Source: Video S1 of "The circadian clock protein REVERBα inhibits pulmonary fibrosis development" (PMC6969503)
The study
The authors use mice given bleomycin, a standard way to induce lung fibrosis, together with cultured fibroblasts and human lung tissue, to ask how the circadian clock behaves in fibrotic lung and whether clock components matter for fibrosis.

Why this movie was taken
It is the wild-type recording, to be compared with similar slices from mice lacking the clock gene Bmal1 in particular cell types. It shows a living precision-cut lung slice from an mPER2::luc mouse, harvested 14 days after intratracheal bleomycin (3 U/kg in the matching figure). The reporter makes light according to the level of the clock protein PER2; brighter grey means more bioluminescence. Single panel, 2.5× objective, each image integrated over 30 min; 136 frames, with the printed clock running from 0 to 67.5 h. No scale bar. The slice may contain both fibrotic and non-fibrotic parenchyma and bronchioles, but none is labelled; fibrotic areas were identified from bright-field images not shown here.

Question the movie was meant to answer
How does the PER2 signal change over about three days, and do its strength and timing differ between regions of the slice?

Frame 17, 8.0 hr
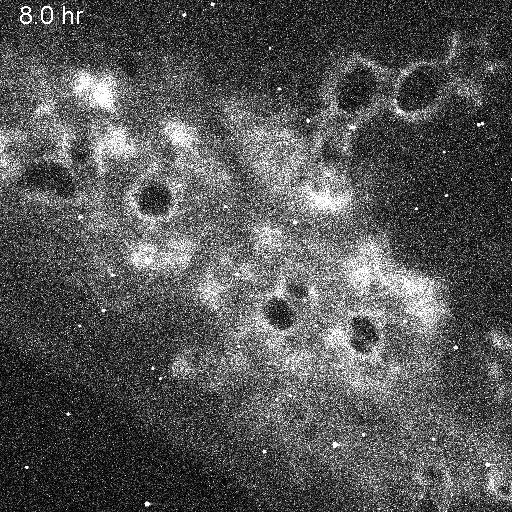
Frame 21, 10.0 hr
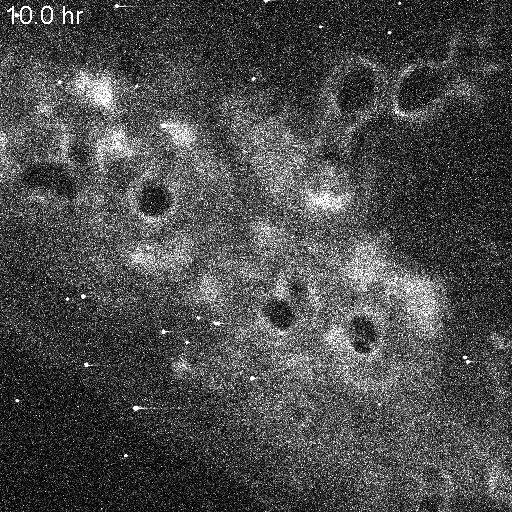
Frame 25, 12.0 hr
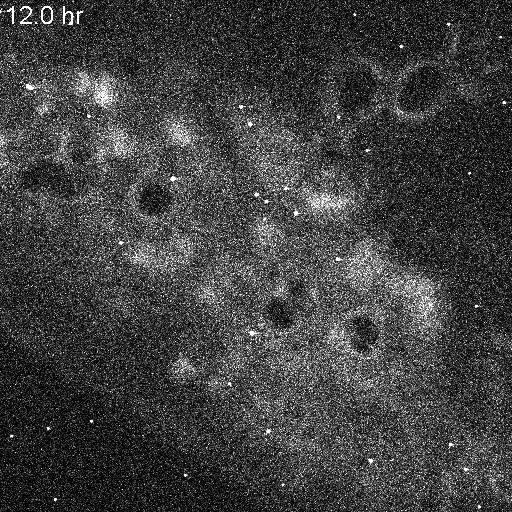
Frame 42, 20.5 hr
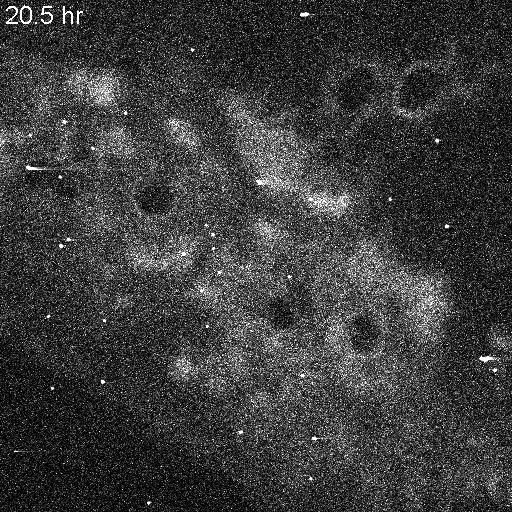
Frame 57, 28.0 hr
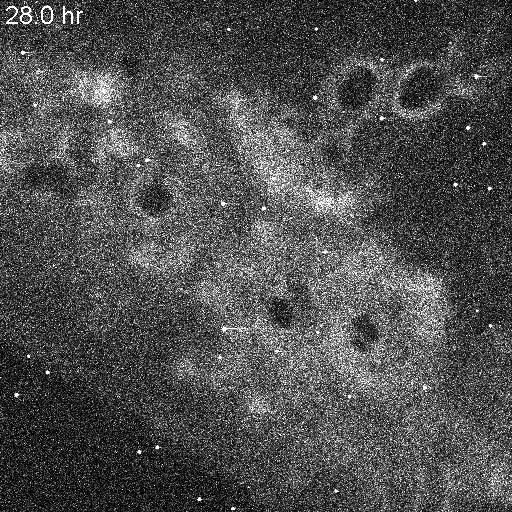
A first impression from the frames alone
The brightest part of the wedge moves from base to body over successive cycles. At 8–13 h the base is the brightest part while the body is nearly lost. At 20–27 h both shine. Near 39–42 h the residue is a thin arc along the edge facing the cleft. From about 50 to 57 h the middle of the body dominates and the base is faint. Uniform dimming would preserve the pattern, so a phase split, a slow phase gradient or selective loss of signal in the base is needed. A sharp internal border could mark two cell populations, for example inflamed core and fibroblast edge (a guess).

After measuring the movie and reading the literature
Two fixed lung patches swap brightness, nothing moves
In one scarred mouse-lung slice, two stationary patches of clock-protein light peak together at first, but one then fades faster and peaks about 3 to 4 hours earlier in the next cycle, so the brightest spot seems to move although no light travels.

First, the limits. The cause was not tested: the movie has no stain, constitutive reporter or cell-level view, and only two cycles of one wedge. The wider idea that asynchrony grows in the dish held in 2 of 3 slices and reversed in the third.

The wedge is a bright flap of scarred tissue at the edge of the fibrotic zone in a living lung slice whose glow follows the clock protein PER2. The first reader saw its brightest part pass from base to body. The order does change, but nothing travels: light stays in two stationary patches along the outer edge. The base is about 1.6 times as bright as the mid-body at 11 h, about equal at 32-40 h and 0.8 times at 53-59 h, partly recovering in between and afterwards. At 44 and 48 h the extreme tip is briefly brightest. The stills exaggerated the extremes; neither patch is ever nearly lost.

Two processes fit best. The base loses mean signal faster (late-to-early ratio 0.50-0.65 against about 0.74), as do 16 of 23 locally bright blocks in this slice. Timing also separates. Both patches peak near 25 h, but the base peaks again near 48 h and the mid-body near 52 h. The lag was 3.5-5 h in 4 of 4 disjoint data subsets, and 3-3.5 h using only data after 30 h. Giving the base its own fading curve but the mid-body's rhythm reproduced its early peak in at most 1% of simulations. Against this, the bootstrap range for the lag is 0.5 to 6.5 h, the second peak is weak, and an unexplained jump in background light at 28 h precedes the divergence. Drift is about a pixel and no abrupt refocus is seen.

A fixed phase split is thus wrong and fading alone unlikely. Two cell populations with a sharp border remain untested; timing changes gradually within 1-2 h errors, and the tip is also early. The wedge is not special: among 477 nearby block pairs sharing a first peak, 116 differ by at least 4 h at the second, and similar pairs occur in both knockout slices.

The source paper uses this slice in Fig. 1A, reports phase asynchrony, and plots first-peak times and periods of about 15-28 h, but does not follow positions from cycle to cycle. Its phase map fits a shared first peak. The nearest published case opened is hepatocyte cultures that diverge locally after a common start; single fibroblasts have periods of 22.5-27 h. What remains is an ordinary local example of tissue losing synchrony while fading unevenly.

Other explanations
1. Common phase with selective fading only (20%). For: fading is real and 16 of 23 locally bright blocks fade faster than the slice median; lag lower bound only 0.5 h. Against: ratio rises again (0.96 to 1.09 and 0.79 to 0.92); null simulations fail; 4 of 4 subsets show the lag.
2. Fixed phase split or gradient from the start (3%). Against: first peaks agree within about 1 h.
3. Focus change, drift or slice flattening (5%). For: fine contrast falls slice-wide at 24-32 h. Against: no extra blur at the step, about 1 px drift, ring contrast later recovers; blur alone should not give a 3-4 h lag. Slow local relaxation is not excluded.
4. The 28 h disturbance reset patches differently (contributor, about 10%; cannot be tested, its nature is unknown). For: it precedes the divergence. Against: S3 shows growing spread without a step of that size (largest later jump 3.0 vs 11.4 here).
5. Two cell populations with a sharp border: not tested (no stain) and no sharp step seen. Second-peak time changes about 52, 50, 48 h along about 60 px with errors of 1-2 h, and the tip is early as well.

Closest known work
NEAREST: PMC3911982 (opened, passages): PER2::LUC hepatocyte cultures start synchronised after a medium change, then show spatially clustered periods with weak local coupling. Same: common start, then local divergence in peripheral tissue cells. Differs: cultured hepatocytes, not a fibrotic lung slice. Left as new: only the instance in lung tissue, for one wedge. 
PMC6969503 (source; opened): same slice, asynchrony and period scatter; no following of positions across cycles. 
PMC3315561 (opened, passages): uncoupled single PER2::LUC fibroblasts, mean periods 22.5-27.0 h, within-cell SD 1.96 h per cycle; short recordings overstate period differences, which applies to our two cycles. Dispersed cells rather than patches. 
PMC4961434 (opened, passages): single-cell rhythms initially synchronised in heart explants, desynchronised in dispersed cells. 
PMC12913583 (opened, passages): whole-slice lung PER2::LUC with ethanol, no spatial imaging. 
PMC3162606 (abstract only): travelling phase waves in the SCN, unlike this. 
Seven searches of the openly licensed set found no paper on wedge-scale timing in fibrotic lung.

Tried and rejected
Travelling wave: none in kymographs. Drift and abrupt refocus: rejected. Saturation creating early base dominance: it works the other way (median ratio 1.68 vs mean 1.46 at 8 h). Background choice: little effect. Fading alone with mid's rhythm: fails simulations. Wedge as special: rejected; of 477 block pairs 45-95 px apart that share a first peak within 0.5 h, 116 (24%) differ by 4 h or more at the second, as do 79 of 435 in S2 and 117 of 273 in S3 (includes noise). Sharp internal border: not resolved. Growing asynchrony as a rule: not upheld, S2 contradicts it.

